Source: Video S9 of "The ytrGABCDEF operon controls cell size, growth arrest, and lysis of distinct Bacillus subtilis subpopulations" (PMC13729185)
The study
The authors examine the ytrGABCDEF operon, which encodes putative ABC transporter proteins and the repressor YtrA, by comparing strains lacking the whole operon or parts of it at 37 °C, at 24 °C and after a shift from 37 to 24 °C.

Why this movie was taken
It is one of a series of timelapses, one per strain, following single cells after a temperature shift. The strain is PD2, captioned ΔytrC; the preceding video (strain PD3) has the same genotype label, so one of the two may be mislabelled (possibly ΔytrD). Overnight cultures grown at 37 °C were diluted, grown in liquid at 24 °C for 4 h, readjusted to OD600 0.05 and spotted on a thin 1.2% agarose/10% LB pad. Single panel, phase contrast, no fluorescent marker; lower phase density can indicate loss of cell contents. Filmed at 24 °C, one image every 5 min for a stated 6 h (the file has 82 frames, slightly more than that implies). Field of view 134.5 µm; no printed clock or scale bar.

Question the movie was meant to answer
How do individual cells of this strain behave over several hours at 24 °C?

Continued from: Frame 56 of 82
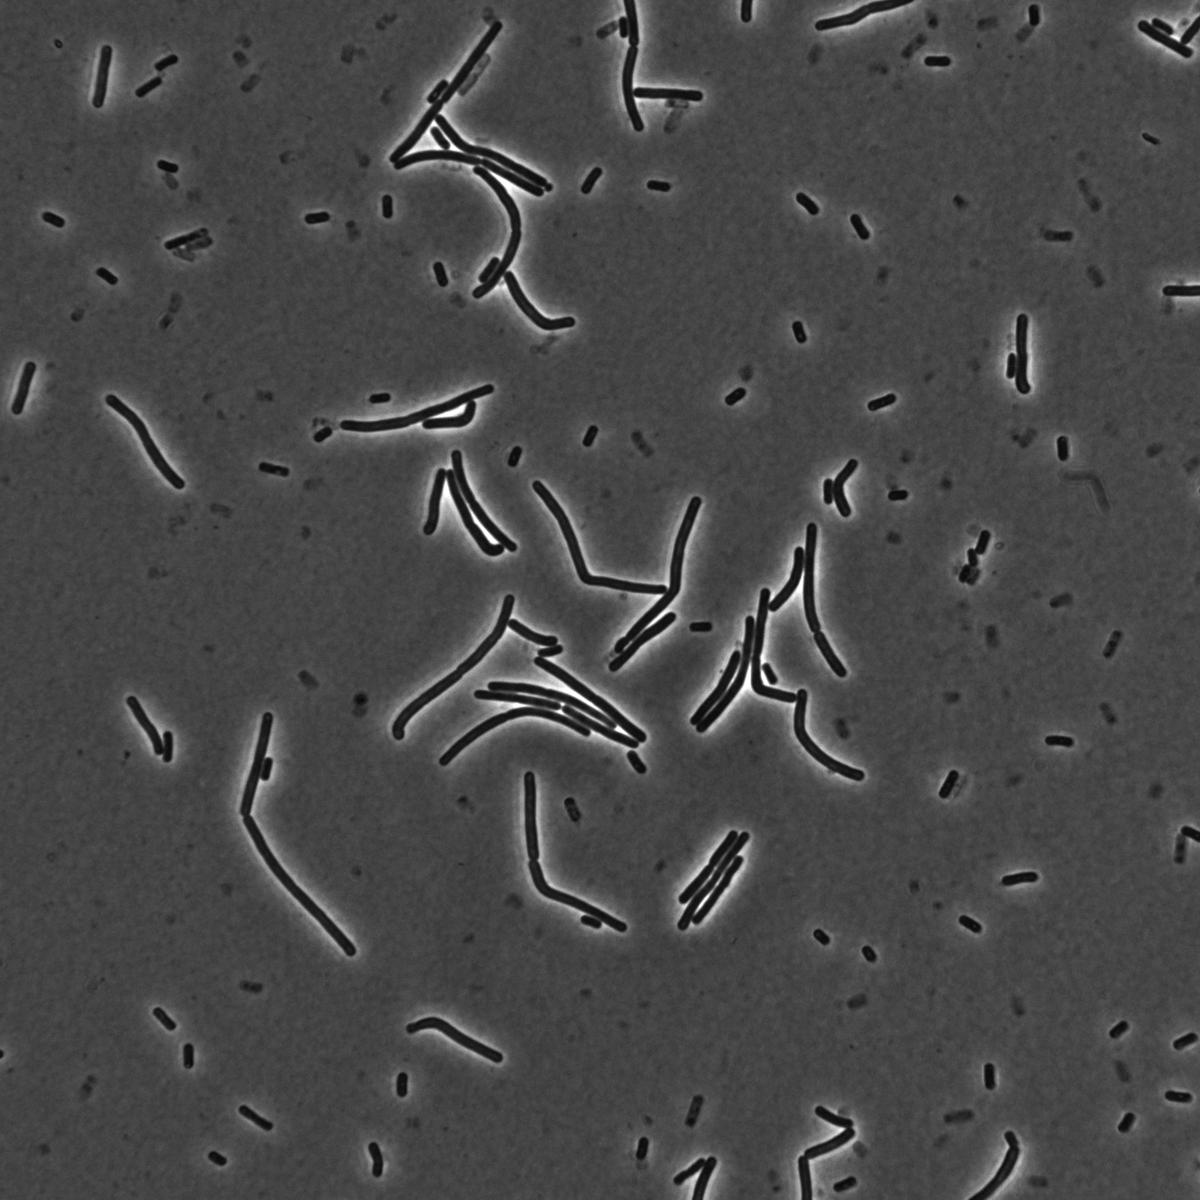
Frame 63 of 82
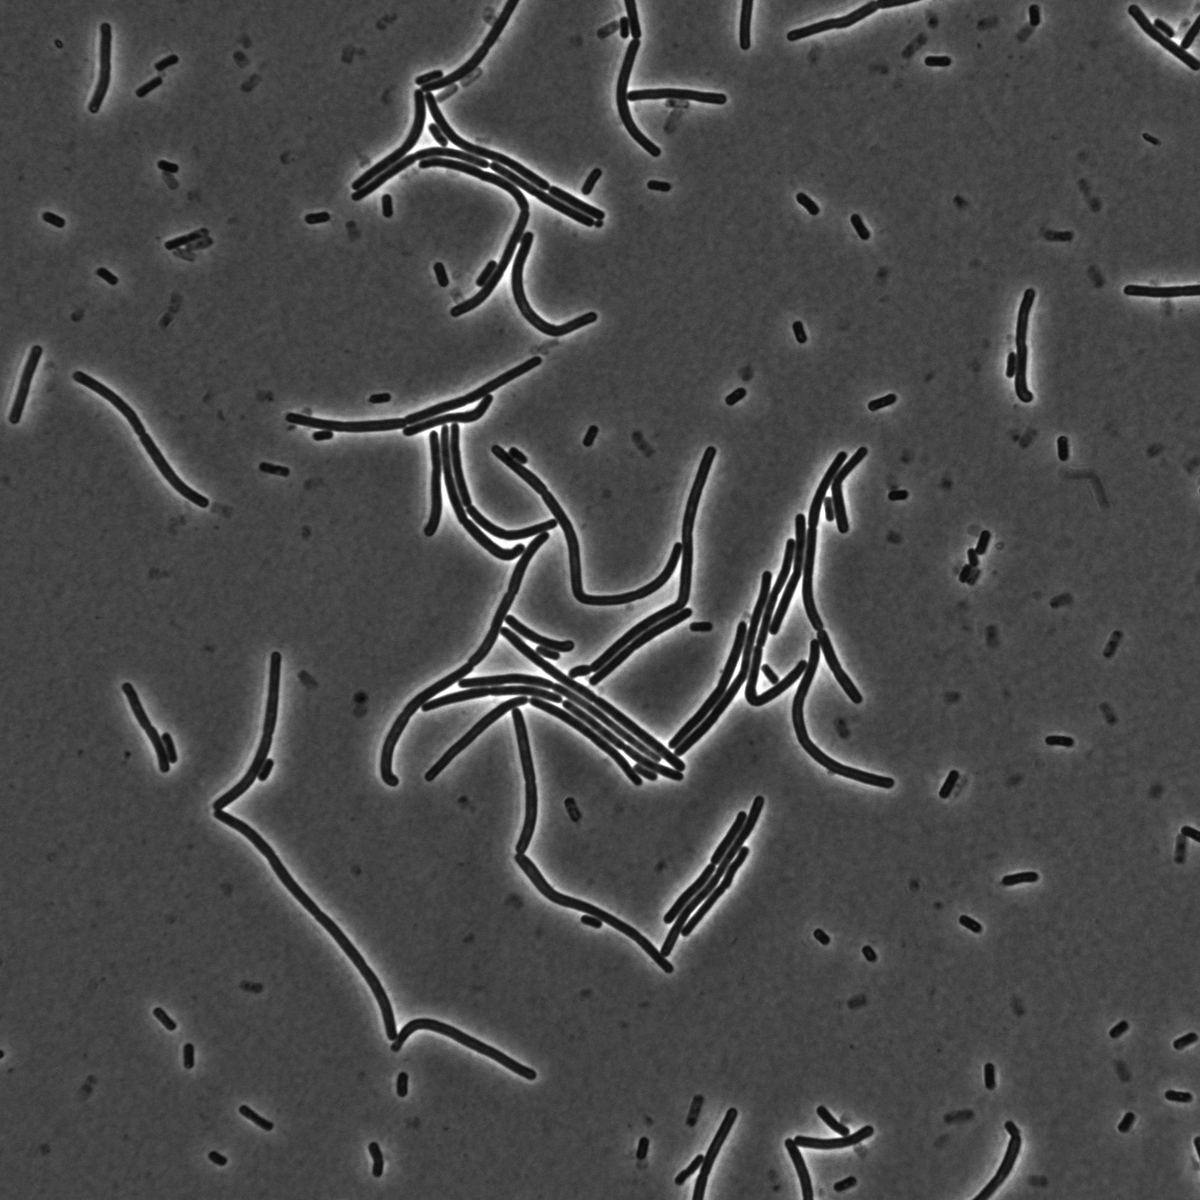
The growers are approaching a common, nearly steady rate. Over these 35 min the fastest chains lengthen by about 60–70%, equivalent to doubling in roughly 45–50 min, only slightly faster than before. Slower starters gain about 50–60%, so most of their difference was probably the length of the lag. Width stays constant, so sidewall synthesis still matches growth.

Growth now turns into mechanical force, because chains elongating on a confined pad meet each other. The long lower-left chain runs into a bent neighbour, and the lower central chain reaches the trio at one end and the bundle at the other. One sharp kink relaxes into a smooth U as the arm's tip slides past its partner, so these walls bend without visible rupture. In the upper cluster a straight chain folds at a new hinge, probably a septum opened by autolysins under load. Some stretches exceed 30 µm with few visible joints, so separation still lags elongation.

Short rods remain inert even where growers touch them. The mottled rod stays pale, and I see no new lysis.

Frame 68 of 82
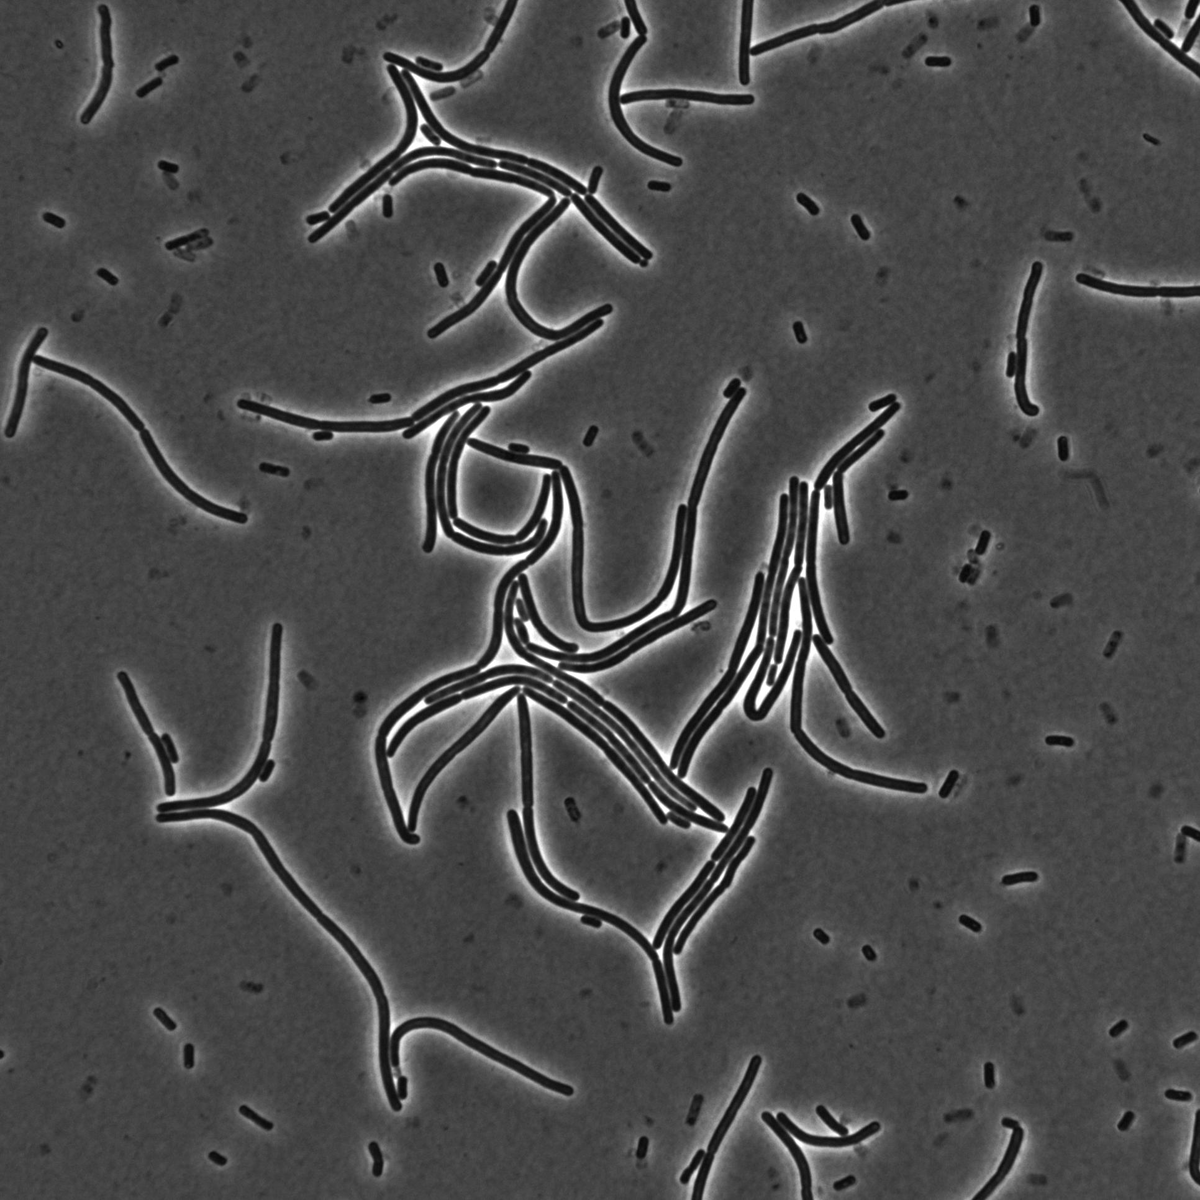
Growth holds steady while division sites open under load. Isolated rods and chains lengthen by about 30–45% in 25 min, equivalent to doubling in roughly 45–65 min, so the growers have probably reached near-constant growth for this pad.

Separation is catching up. At the sharp lower-left hinge, the two sister ends part and extend side by side as a forked pair. The lower central chain breaks at its bend and its new ends slide past each other. Both probably reflect autolysins weakening a septal junction that compression then opens. Fine gaps now divide many bundled strands into shorter cells, which favours chains over long undivided filaments there.

One dense short rod touched by the tip of a growing central strand abruptly turns pale and ragged within the last 5 min, almost certainly by lysis. Growth pressure may have triggered it, but other touched rods, including one displaced by a chain tip, stay dense, so prior wall damage or coincidence is possible. The growers show no lysis.

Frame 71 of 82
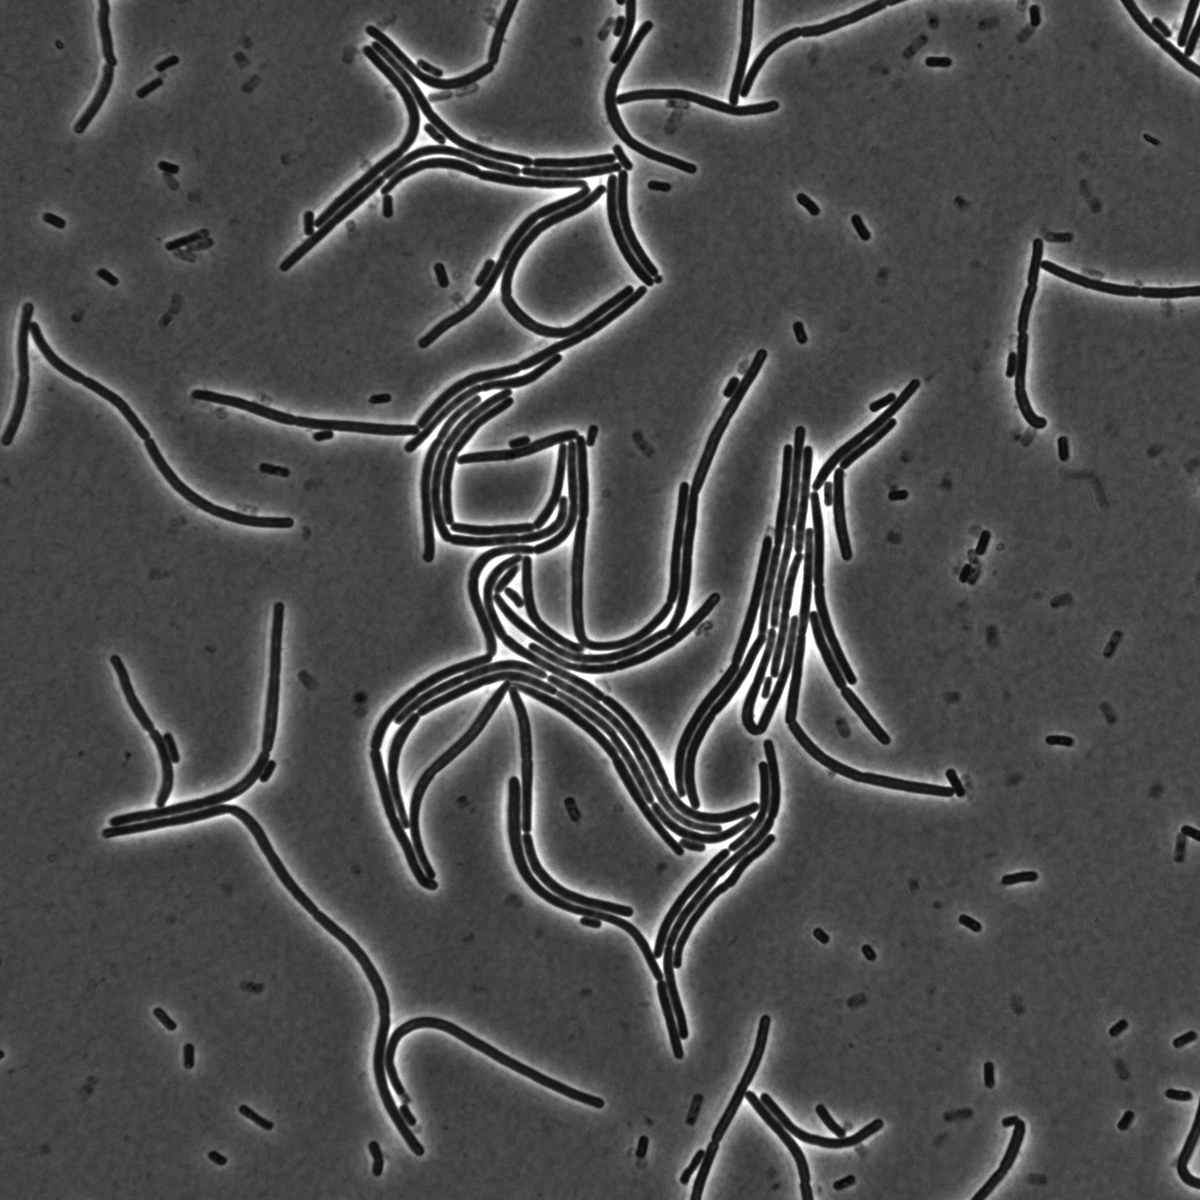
The growers keep adding wall at about the same rate, and the force of that growth now reshapes whole groups of chains. A fairly isolated chain on the left gains roughly a quarter of its length in 15 min, equivalent to doubling in 45–50 min.

In the centre, the rounded loop squares off into straighter sides with abrupt corners. Its corners are probably septal junctions that yield more easily than the sidewalls. The long bundle pushes into the trio below it, and both bend together, so adjacent strands transmit compression without visible rupture. Already parted strands in the lower centre slide further past each other.

Elongating chains also shove or rotate several dense short rods, including one at a chain tip below the right-hand bundle. None clearly lyses, which weakens the idea that contact pressure alone caused the earlier lysis and fits better with prior damage in that cell. These rods still do not grow, so the split between growers and inert cells persists.

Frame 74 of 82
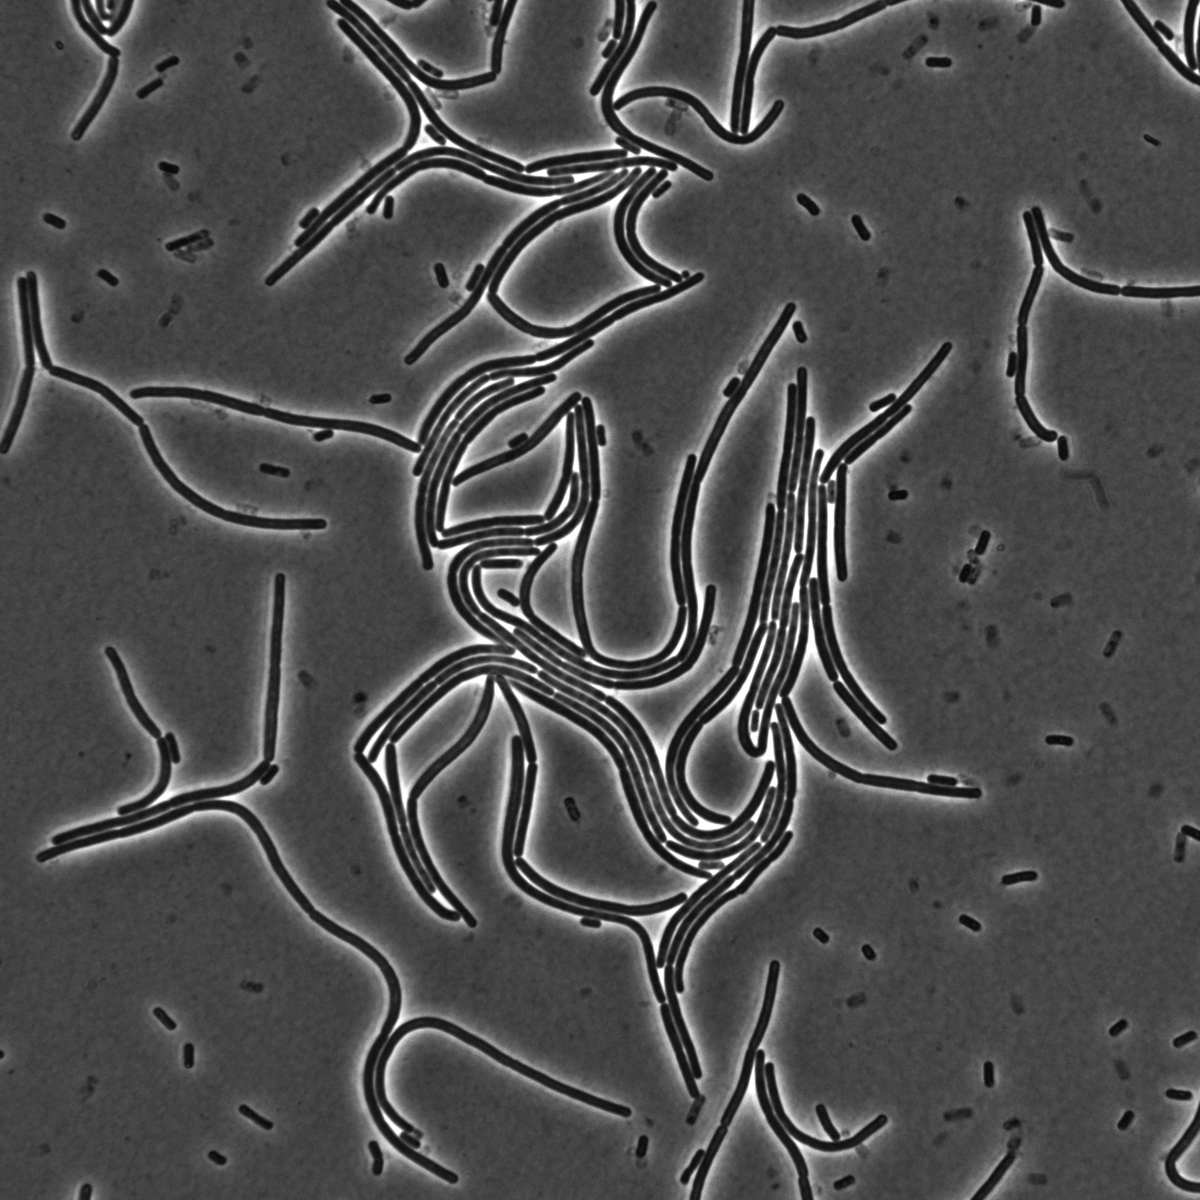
Growth continues at its earlier pace, with free arms and chains gaining about 20–25% in 15 min. The new stress now concentrates at septal junctions, where smooth arcs break into corners. The arc left of the central bundle folds, and two sister ends of the isolated left chain move out side by side beyond a fresh hinge. Separation by autolysins, finished off by compression, remains the likely mechanism. The central bundle and trio bend together into a deep U, so linked walls still flex without visibly bursting.

One chain does lose its end. Near the lower right, a hooked chain's short terminal arm and the adjoining stretch of the growing chain both turn pale and mottled within the last 5 min. Their outlines remain in place, so these end cells lysed while the rest of the chain stayed dense. The tip was growing into open pad, so squeezing is an unlikely trigger; a septum or pole over-cut by autolysins is one possibility. Separately, an inert short rod carried along at the tip of the central bundle pales as it is pinched between bundle and trio. It probably lost contents too, though the closing strands also brighten the space around it. Most short rods stay dense and inert, even when chains rotate them.

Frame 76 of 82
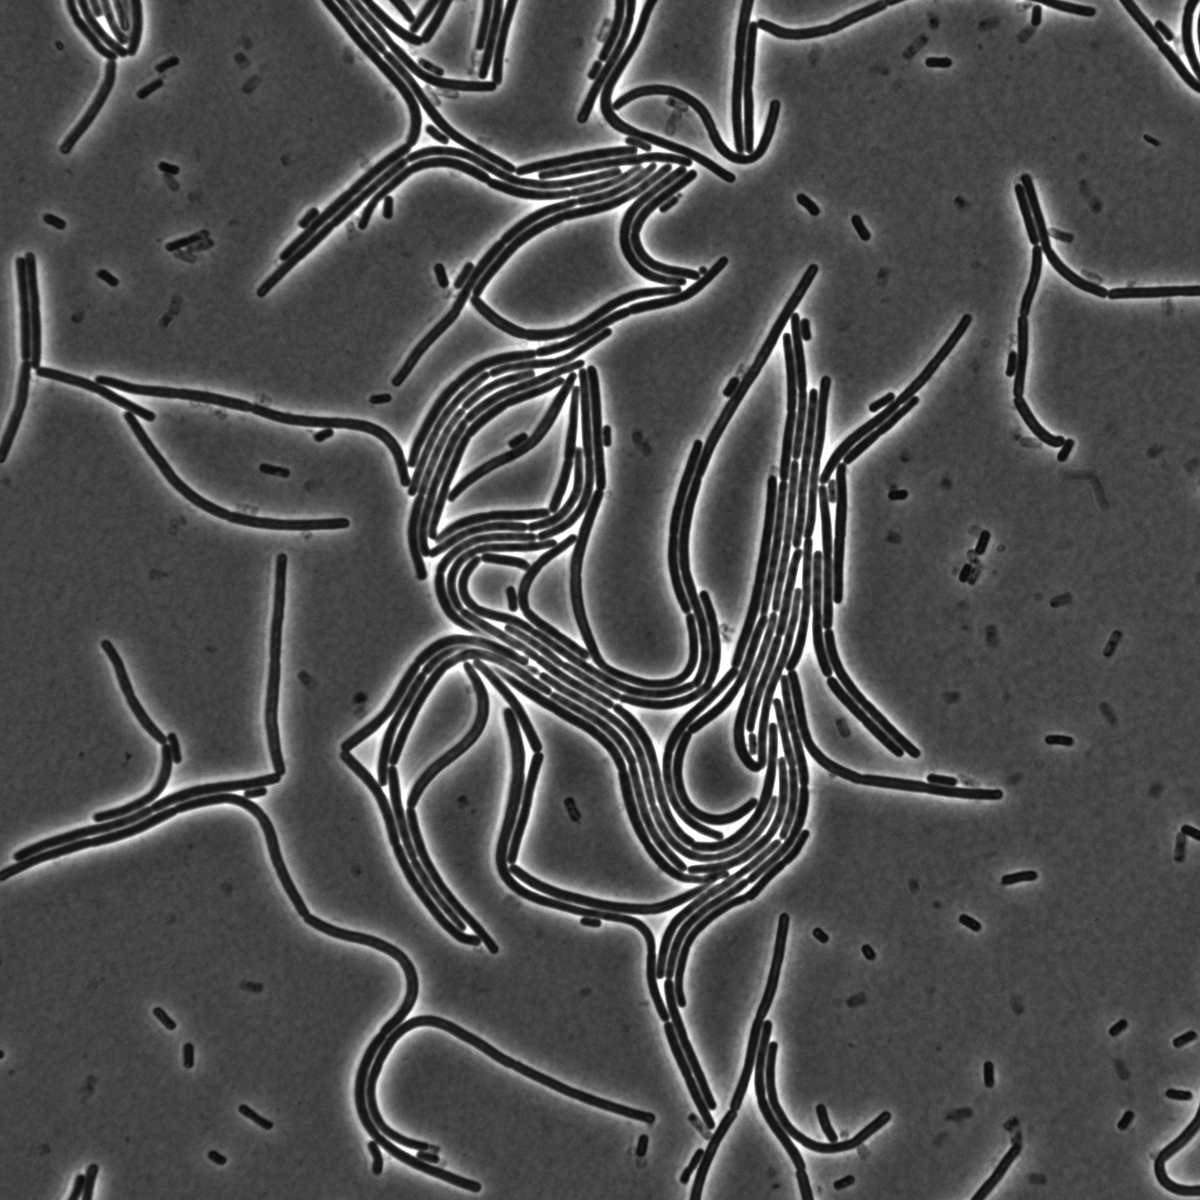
The growers hold their exponential pace, and the force of that growth keeps breaking chains at their septal junctions. Both arms of the isolated left chain gain roughly 15–17% in 10 min, equivalent to doubling in about 45–50 min. At this chain's recent hinge, the lower arm has now come apart and its new end overlaps its former partner. Autolysins probably thinned the shared septal wall first, and compression finished the split. The upper arm's far tip, blocked by the central bundle, bends down alongside it instead of snapping, so intact sidewalls can turn axial growth into bending.

The same load deepens the S-bend in the lower-left chain and sharpens the corner left of the bundle. In the central U, many strands show short segments with gaps, supporting chains of divided cells rather than undivided filaments.

Advancing tips rotate several inert rods without visible growth or lysis in them. At the lower right, the lysed chain end stays as pale remnants while the chain behind it remains dense, so each cell had its own closed membrane and the loss stopped at a septum. I see no new clear lysis among growers.

